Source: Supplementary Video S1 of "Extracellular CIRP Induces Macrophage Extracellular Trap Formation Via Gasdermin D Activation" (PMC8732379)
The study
Cold-inducible RNA-binding protein (CIRP), when outside cells, acts as a danger signal that promotes inflammation. The authors add recombinant murine CIRP (rmCIRP) to macrophages and test whether the cells release extracellular traps (DNA carrying nuclear and cytoplasmic proteins), and whether the pore-forming protein gasdermin D and caspase-1 play a part.

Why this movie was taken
It is the basic comparison of untreated and treated cells. Human monocytic THP-1 cells were differentiated into macrophages with PMA. Left panel (-rmCIRP): PBS control; right panel (+rmCIRP): rmCIRP, 1 µg/ml according to the matching figure. Imaging began immediately after treatment. Grey is differential interference contrast (DIC), showing the cells; orange is SYTOX Orange (0.6 µM), a membrane-impermeant DNA dye that labels DNA outside cells or in cells with a permeable membrane, so it can also mark dead cells. Frames are 15 min apart for 20 h; the clock reads hours:minutes. Scale bar 100 µm.

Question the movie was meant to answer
Does SYTOX Orange staining or cell appearance differ over time between the two conditions, and if so, when and how?

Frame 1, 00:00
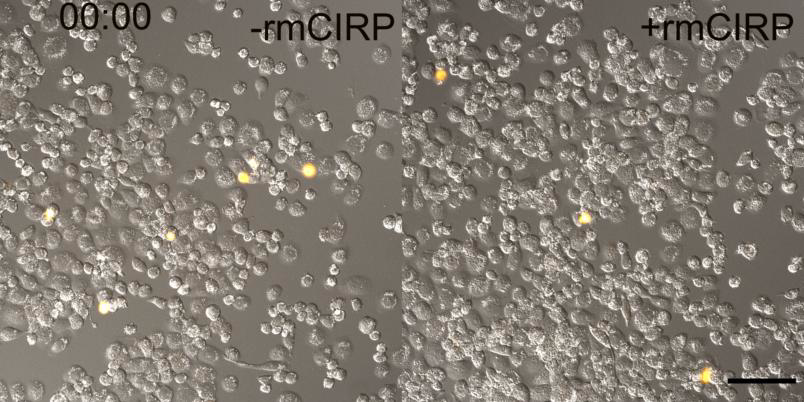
THP-1 monocytes pushed by PMA stop dividing, stick down and become macrophage-like, gaining granular cytoplasm and the sensors that detect danger signals. Here most cells are rounded or modestly spread and clustered, with a few elongated ones, so differentiation and adhesion look uneven. An intact plasma membrane keeps SYTOX Orange away from the nucleus; the dye lights up only where DNA becomes accessible, through membrane rupture, large enough membrane lesions, or expulsion of chromatin. CIRP normally handles RNA inside cells, but outside them it is known from other work to engage receptors such as TLR4 and TREM-1. The experiment asks whether that signal drives macrophages to release DNA traps, possibly through caspase-1 cleaving gasdermin D, whose N-terminal fragments form membrane pores.

At the moment of treatment nearly all cells in both cultures exclude the dye. About five or six are SYTOX-positive in the control and three in the rmCIRP culture, all as compact, cell- or nucleus-sized spots with no spread-out DNA. These are probably cells that died during differentiation or handling, since rmCIRP has had no time to act. The treated field is more crowded, so later counts should be judged against cell number and this starting background.

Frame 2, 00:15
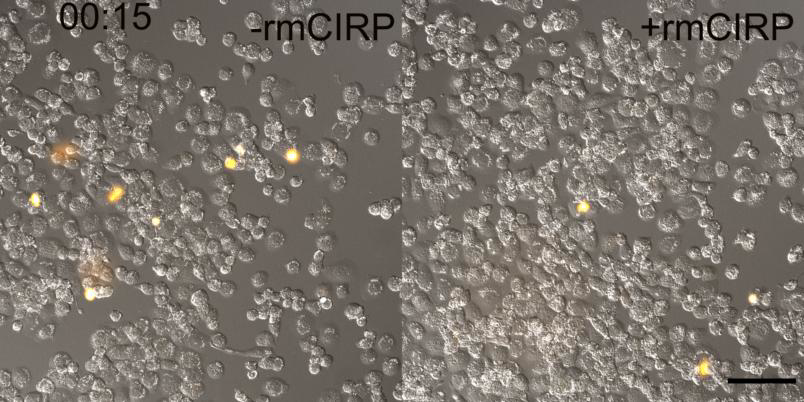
Neither culture shows a response that can be credited to rmCIRP yet; nearly all macrophages still exclude SYTOX Orange and keep their rounded, granular form. In known pathways, TLR4-driven priming and caspase-1 activation usually need longer than 15 minutes to lead to membrane rupture, so this quiet start is expected.

The new staining is mostly in the PBS control: one bright, irregular body and two faint, diffuse patches, one beside a cell that was already positive. They could be macrophages newly losing membrane integrity, or DNA leaking from dead ones. Their blurred edges also fit loosely attached dead cells or debris drifting above the focal plane, so they are not evidence of traps. In the rmCIRP culture one compact positive spot has disappeared and another has appeared, leaving the count at three; dead cells detaching and settling could explain this. Background death and movement of dead material therefore already make small early differences unreliable.

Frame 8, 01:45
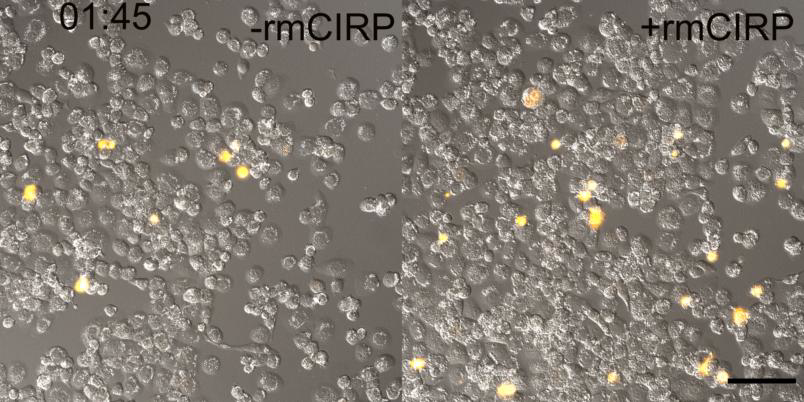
The rmCIRP culture now has a growing minority of macrophages whose DNA is reachable by SYTOX Orange, while the PBS control stays at background. Treated positives climb steadily from about 00:45, from three to roughly 20; the control stays near six or seven. Greater crowding alone would not explain a several-fold rise in one culture.

Some positives are dead cells moving or settling: one bright body shifts between clusters before staying put, and the control's diffuse patches vanish by 00:30, supporting the drifting-debris reading. Others appear within clusters and persist, as expected when a cell loses membrane integrity in place. Most signals remain compact, so this fits permeabilized, dying cells better than spread traps.

Onset within an hour is fast for a response needing new gene expression. PMA by itself can raise NLRP3 and pro-IL-1β in THP-1 cells, although a day of rest without PMA brings pro-IL-1β back down (PMC9817155). Rapid caspase-1 and gasdermin D pore formation in partly primed cells is therefore possible, but untested here. Most treated macrophages still exclude the dye.

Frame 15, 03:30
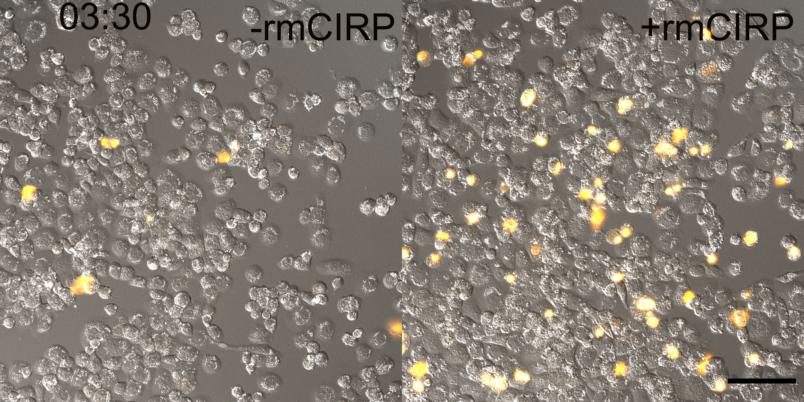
Macrophages in the rmCIRP culture keep losing their DNA barrier one by one, not in a single wave. SYTOX-positive bodies rise from about 20 to between 45 and 50, while the PBS control holds at about five plus one blurred body entering at its edge.

Several treated cells first stain faintly or in speckles, then become bright within 15 to 30 minutes and mostly stay so. That order fits a membrane that becomes leaky and lets the dye reach chromatin in place. A few, such as one large cell lit from about 02:30, carry a diffuse fringe around a bright core, which could be DNA starting to spread or simply a swollen, ruptured cell. Most signals remain compact, so traps are not yet distinguishable from lytic death.

Control corpses change too. One at the edge of a cluster spreads to nearly three times its stained area, and a small central one dims without moving, perhaps covered by living neighbours or losing its DNA. Loosening after death therefore does not require rmCIRP; what rmCIRP changes is how many cells die.

The staggered timing probably reflects cells differing in priming or inflammasome threshold; signals from dying neighbours could add to it. Most treated macrophages still exclude the dye.

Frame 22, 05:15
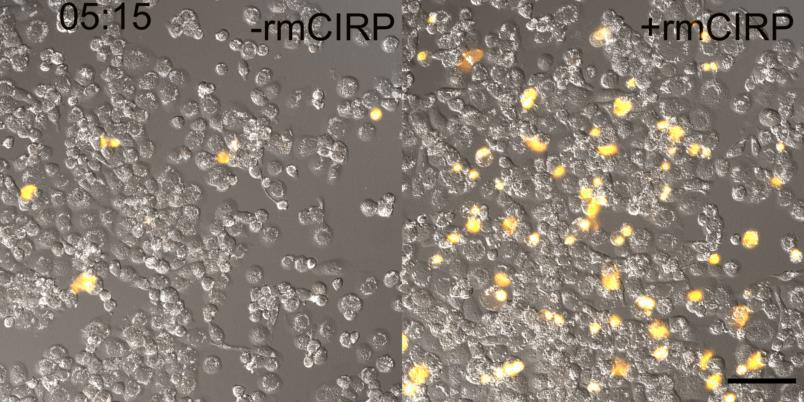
Macrophages in the rmCIRP culture continue to lose membrane integrity, and some now show how. One flattened cell balloons within a single 15-minute step, becoming by 04:45 a translucent sphere about 40 µm wide around a compact SYTOX-positive nucleus, and keeps that form. Such swelling is what water entry through membrane pores would produce, so it fits pyroptosis-like lysis, although other lytic deaths look similar and gasdermin D is not visible here.

Other treated cells change after staining. Several compact signals widen over 15 to 60 minutes into blurred or lopsided patches, and the elongated central body becomes fainter and more smeared. Chromatin may be loosening and leaking from ruptured nuclei, a possible step toward traps, but out-of-focus dead cells could look the same, and no clear strands extend between cells.

Treated positives reach roughly 55 to 60, accumulating at about half the earlier pace. The PBS control keeps four anchored signals, including the corpse that spread earlier; the blurred body at its edge is gone by 03:45, and a compact body turns up on its open side by 04:30, possibly a loose dead cell. Most treated macrophages still exclude the dye.

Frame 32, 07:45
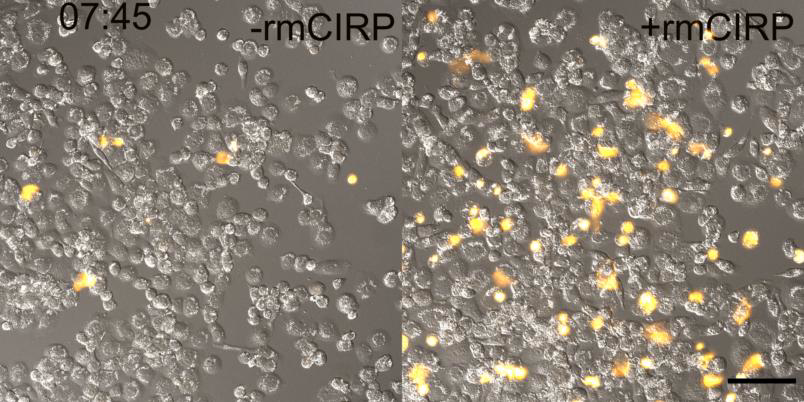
The rmCIRP culture shifts from adding permeable macrophages to loosening the DNA of those it already has. SYTOX-positive bodies stay near 60, yet the area they cover grows by about a quarter while the control's does not. A few cells still fail: one near the right edge stains in speckles at 05:30 and its nucleus lights up by 05:45. Another positive, low in the field by 06:15, appears on bare ground and is probably a dead cell settling. The most responsive cells have probably already lost their barrier.

Near the top, a compact signal broadens and merges with a second stained cell by 06:45; neighbouring signals widen into a blurred band, and an already diffuse patch stretches and fades. This favours decondensed chromatin escaping ruptured cells, an early trap-like form, though crawling neighbours could be pulling soft remains apart. The ballooned cell keeps a faint rim and a compact nucleus, while the body touching it smears, so lysis need not release chromatin. Elsewhere, pyroptotic corpses retained nuclear histone for 3 h (PMC10611922).

In the PBS control four anchored signals persist, one of them separating into two lobes by about 07:00, while loose bodies come and go. Some unstained control macrophages extend processes, a sign they remain alive.

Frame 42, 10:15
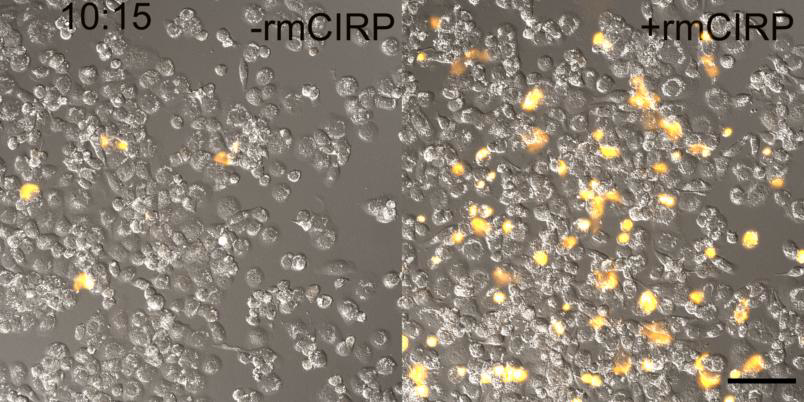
The rmCIRP culture has largely stopped recruiting new permeable macrophages. SYTOX-positive bodies stay near 60, and the stained area, still growing, adds less than a tenth. In a later study from other work, the same treatment of THP-1 macrophages also levelled off at around 10 h, with about 20% of cells dead (PMC12350110). Probably the sensitive subset is spent, or the surviving macrophages have become tolerant or repair their membranes; fading rmCIRP activity is another possibility.

Released or softened chromatin is still slowly rearranged. The broad signal near the top of the treated culture stretches by roughly a cell's width, mostly by 09:30, while the diffuse side of the neighbouring band fades and its compact side stays bright. Such local fading points to DNA dispersing, being digested or shifting out of focus, more than uniform bleaching. The branched central signal barely changes, so it looks like persistent, cell-associated DNA rather than an expanding web.

The PBS control stays flat in number, with a loose body that drifts across open ground and is gone by 09:00. One of its four anchored signals is nevertheless being pulled apart: its two lobes move from about 18 to 26 µm apart among living cells. Treated remains could be tugged in the same way, since many neighbours still exclude the dye and move.

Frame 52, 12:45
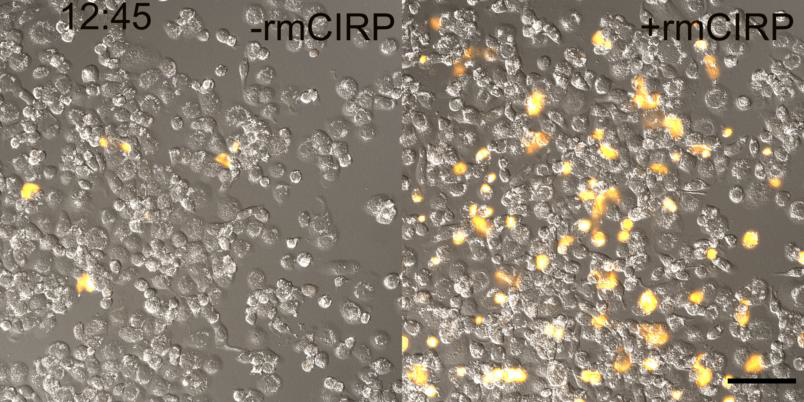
The rmCIRP culture remains near its plateau, with 60 to 70 separate SYTOX-positive bodies, some of them fragments, and the PBS control keeps its four anchored signals. Most apparent newcomers are dead cells on the move: a round positive body crosses open ground at 10:45 to 11:00, and by 11:30 a similar one, probably the same, has joined the compact pair beside the central branched signal, then shifts beneath that signal by 12:45. Such late arrivals should not be counted as new lysis. One death is genuine: an elongated, previously dye-excluding cell at the left of the culture stains faintly by 11:45 and brightly by 12:00.

The remains keep being remodelled. The central branched DNA redraws into a slanted streak, mainly after 12:15, with a living macrophage nestled against it, so it is soft enough to be pulled or to collapse. Lower in the culture, a compact positive turns pale and speckled under granular, dye-excluding cells by about 12:00. Surviving macrophages may be covering or engulfing it, but internal fragmentation would look alike. No DNA web spreads between cells, so rmCIRP's clearest effect remains early membrane loss in a subset, with local chromatin loosening afterward.

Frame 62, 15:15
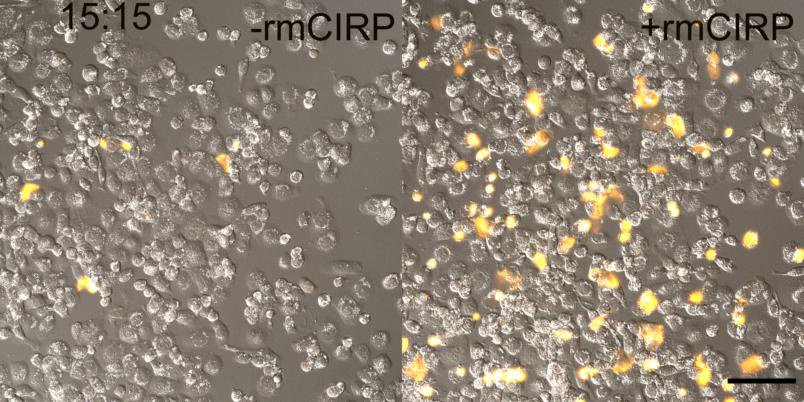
The rmCIRP culture stays on its plateau, with 60 to 70 separate SYTOX-positive bodies, so no second wave of membrane loss follows even after hours of further exposure. What changes is mostly dead material being displaced. The round positive beneath the central branched signal leaves by 14:00; a similar body, probably the same one, then appears on the other side of that signal, touches a broad positive at 14:30, and rests beside clusters farther left by 14:45. In the PBS control, a small positive likewise turns up at successive places along the culture's edge, while the four anchored signals persist, the two lobes of one now about 33 µm apart.

Released or softened chromatin deforms slowly. The central streak regains a forked outline, and two signals low in the treated culture have more ragged edges by 15:15, consistent with loosening DNA or tugging by mobile neighbours. A cluster of granular living macrophages also crawls up against the ballooned cell's compact nucleus, a first sign that survivors reach the dead. The pale, speckled positive I thought might be engulfed or fragmenting looks brighter again; if it is the same body, temporary covering by living macrophages is likelier than digestion. Most compact positives still show no spreading DNA.

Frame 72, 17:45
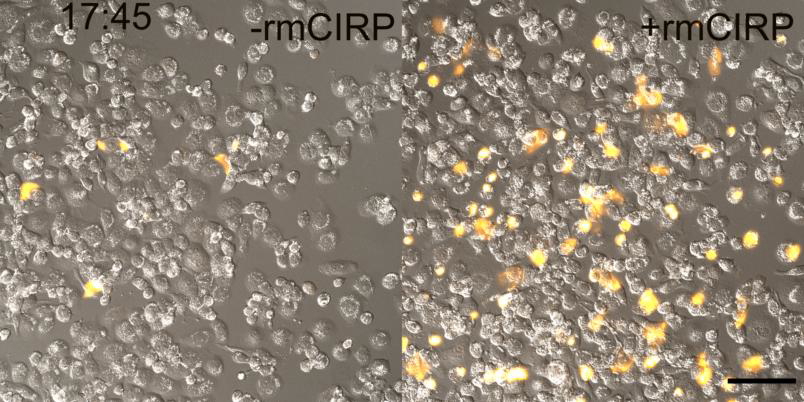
A few macrophages in the rmCIRP culture still lose membrane integrity late. A round cell at the right, dye-excluding until 15:45, glows across its whole body at 16:00 without moving; the signal then shrinks toward a smaller core. A motile, elongated cell at the upper right rounds up and stains by 16:15. These are isolated events, and the culture stays at 60 to 70 SYTOX-positive bodies.

Dead material keeps turning over as well. One compact positive leaves its cluster, crosses several cell widths toward the top left and rests there from 16:15; another arrives by 16:30 and settles against a broad positive by 16:45. The large, fuzzy body in the upper culture keeps its place for hours, tilts and broadens by 17:15, then is gone by 17:30. Such abrupt loss fits detachment better than gradual DNA digestion. The central branched DNA looks more compact, its lower arm shortened or obscured by a round living macrophage lying on it, and more macrophages now cover the ballooned cell's nucleus.

In the PBS control, the four anchored signals persist, but two visibly change outline, one curving around a living cell. Late reshaping of dead remains therefore is not specific to rmCIRP, and living neighbours probably contribute in both cultures.

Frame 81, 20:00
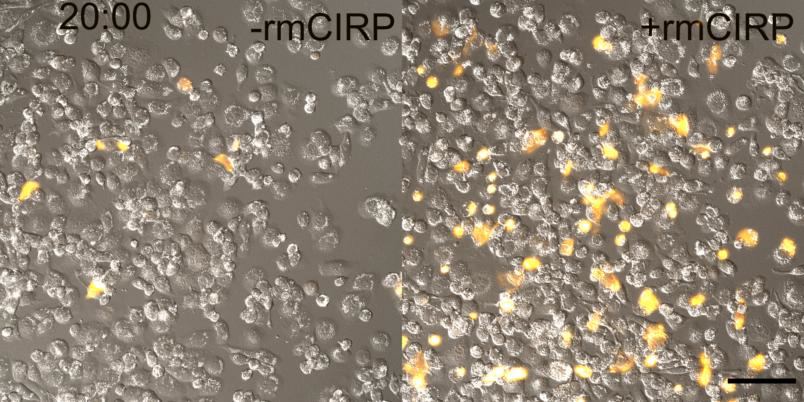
The rmCIRP culture ends on its plateau, with 60 to 70 separate SYTOX-positive bodies and most macrophages still dye-excluding. In the PBS control, four anchored signals persist, but one cell or its remains in the upper culture changes nearly in place: a small point appears at 18:15, brightens by 19:15 and becomes a mottled, cell-sized glow by 19:45. This could be spontaneous late death with loosening chromatin, or a macrophage taking up a dead fragment. Another faint positive reaches the control's edge.

Chromatin in the treated culture is still being reshaped. The central DNA regains its forked arms, so its earlier compaction was reversible, and a narrow streak persists near the top left. One isolated positive at the right, compact since about 04:00, turns mottled and widens by roughly a quarter at 19:15. Late loosening is likelier than covering, since only a small unstained cell touches it; chromatin can apparently stay compact for 15 hours before it gives way.

Over 20 hours, then, rmCIRP's clearest effect is staggered early membrane loss in a subset, followed by local DNA spreading in some. Trap release is plausible, but SYTOX and DIC alone cannot separate it from lytic death or show gasdermin D's role. Small traps from surviving cells, reported in other work by high-power confocal imaging (PMC12350110), would probably escape notice at this scale.

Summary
PMA-differentiated macrophages keep SYTOX Orange away from their DNA while the plasma membrane is intact. Both cultures start with few positives: about five or six with PBS and three with rmCIRP. From about 00:45, rmCIRP-treated macrophages lose this barrier one by one, reaching roughly 20 positives by 01:45, 45 to 50 by 03:30 and 55 to 60 by 05:15; numbers then drift only to 60 to 70 separate bodies by 20:00. One cell balloons to about 40 µm around a compact stained nucleus by 04:45, as expected of lysis through water entry. From 05:15 to 10:15 the stained area grows by about a third with almost no added bodies, as some signals broaden into irregular patches or streaks, probably chromatin loosening and escaping; most stay compact. Later changes are mainly displacement and reshaping of dead material by living neighbours, with isolated late deaths near 12:00 and 16:00. Most treated macrophages still exclude the dye at the end. PBS-treated cells keep four anchored signals, with transient loose bodies and one late signal from 18:15; control corpses also spread and are pulled apart. CIRP receptors, caspase-1 and gasdermin D are plausible drivers from other work, but are not visible here.

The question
Yes: SYTOX staining differs between the conditions, and the movie shows this clearly for this pair of fields. The cultures are similar at 00:00 and 00:15, diverge from about 00:45, and differ strongly by 03:30. The gap persists at 07:45, 15:15 and 20:00, and is too large for the treated field's greater crowding to explain. Cell appearance is answered only partly. Some treated cells swell or develop spread DNA, visible at 07:45 and 15:15, but spreading also occurs in at least one control corpse, and most unstained cells look similar in both cultures. Whether the DNA forms true extracellular traps, and whether gasdermin D or caspase-1 matters, is not answered. A closer companion movie does show a THP-1 nucleus that stains compactly, then spreads into a cell-sized sheet over about two hours, supporting the loosening seen here. In other work, glycine, which blocks membrane rupture, brought rmCIRP-induced SYTOX counts to control level (PMC12350110), so lytic death probably explains most of this signal. Replicate fields and an inactive-protein control would also be needed.

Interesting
First, treated macrophages respond early, then new permeabilization nearly stops while most cells survive. A later study likewise found about 20% dying, with a plateau near 10 h (PMC12350110). This could mean a sensitive subset, acquired tolerance or fading ligand. I am fairly sure of the plateau, not its cause. Adding fresh rmCIRP at 10 h, with an inflammasome (ASC-speck) reporter, would separate these explanations.

Second, permeabilized macrophages diverge: some nuclei stay compact for hours, one for about 15 h before loosening, while others spread soon after staining, and a control corpse spreads too. Lysis may therefore be insufficient for DNA release, with chromatin decondensation as a separate step that does not need rmCIRP. I am moderately sure, because focus and overlap can mimic spreading. Confocal imaging with citrullinated histone H3 staining, plus PAD4 or gasdermin D inhibition, would test it.

Third, dead remains persist among living macrophages, including four control signals lasting about 20 h, so clearance looks poor. Macrophages do crawl onto and reshape them, as on the ballooned cell's nucleus. PMA-differentiated THP-1 cells may engulf corpses weakly, or the remains may resist uptake. Persistence is clear; weak uptake is a guess. Feeding pH-sensitive-dye-labelled corpses, with or without DNase, would test it.

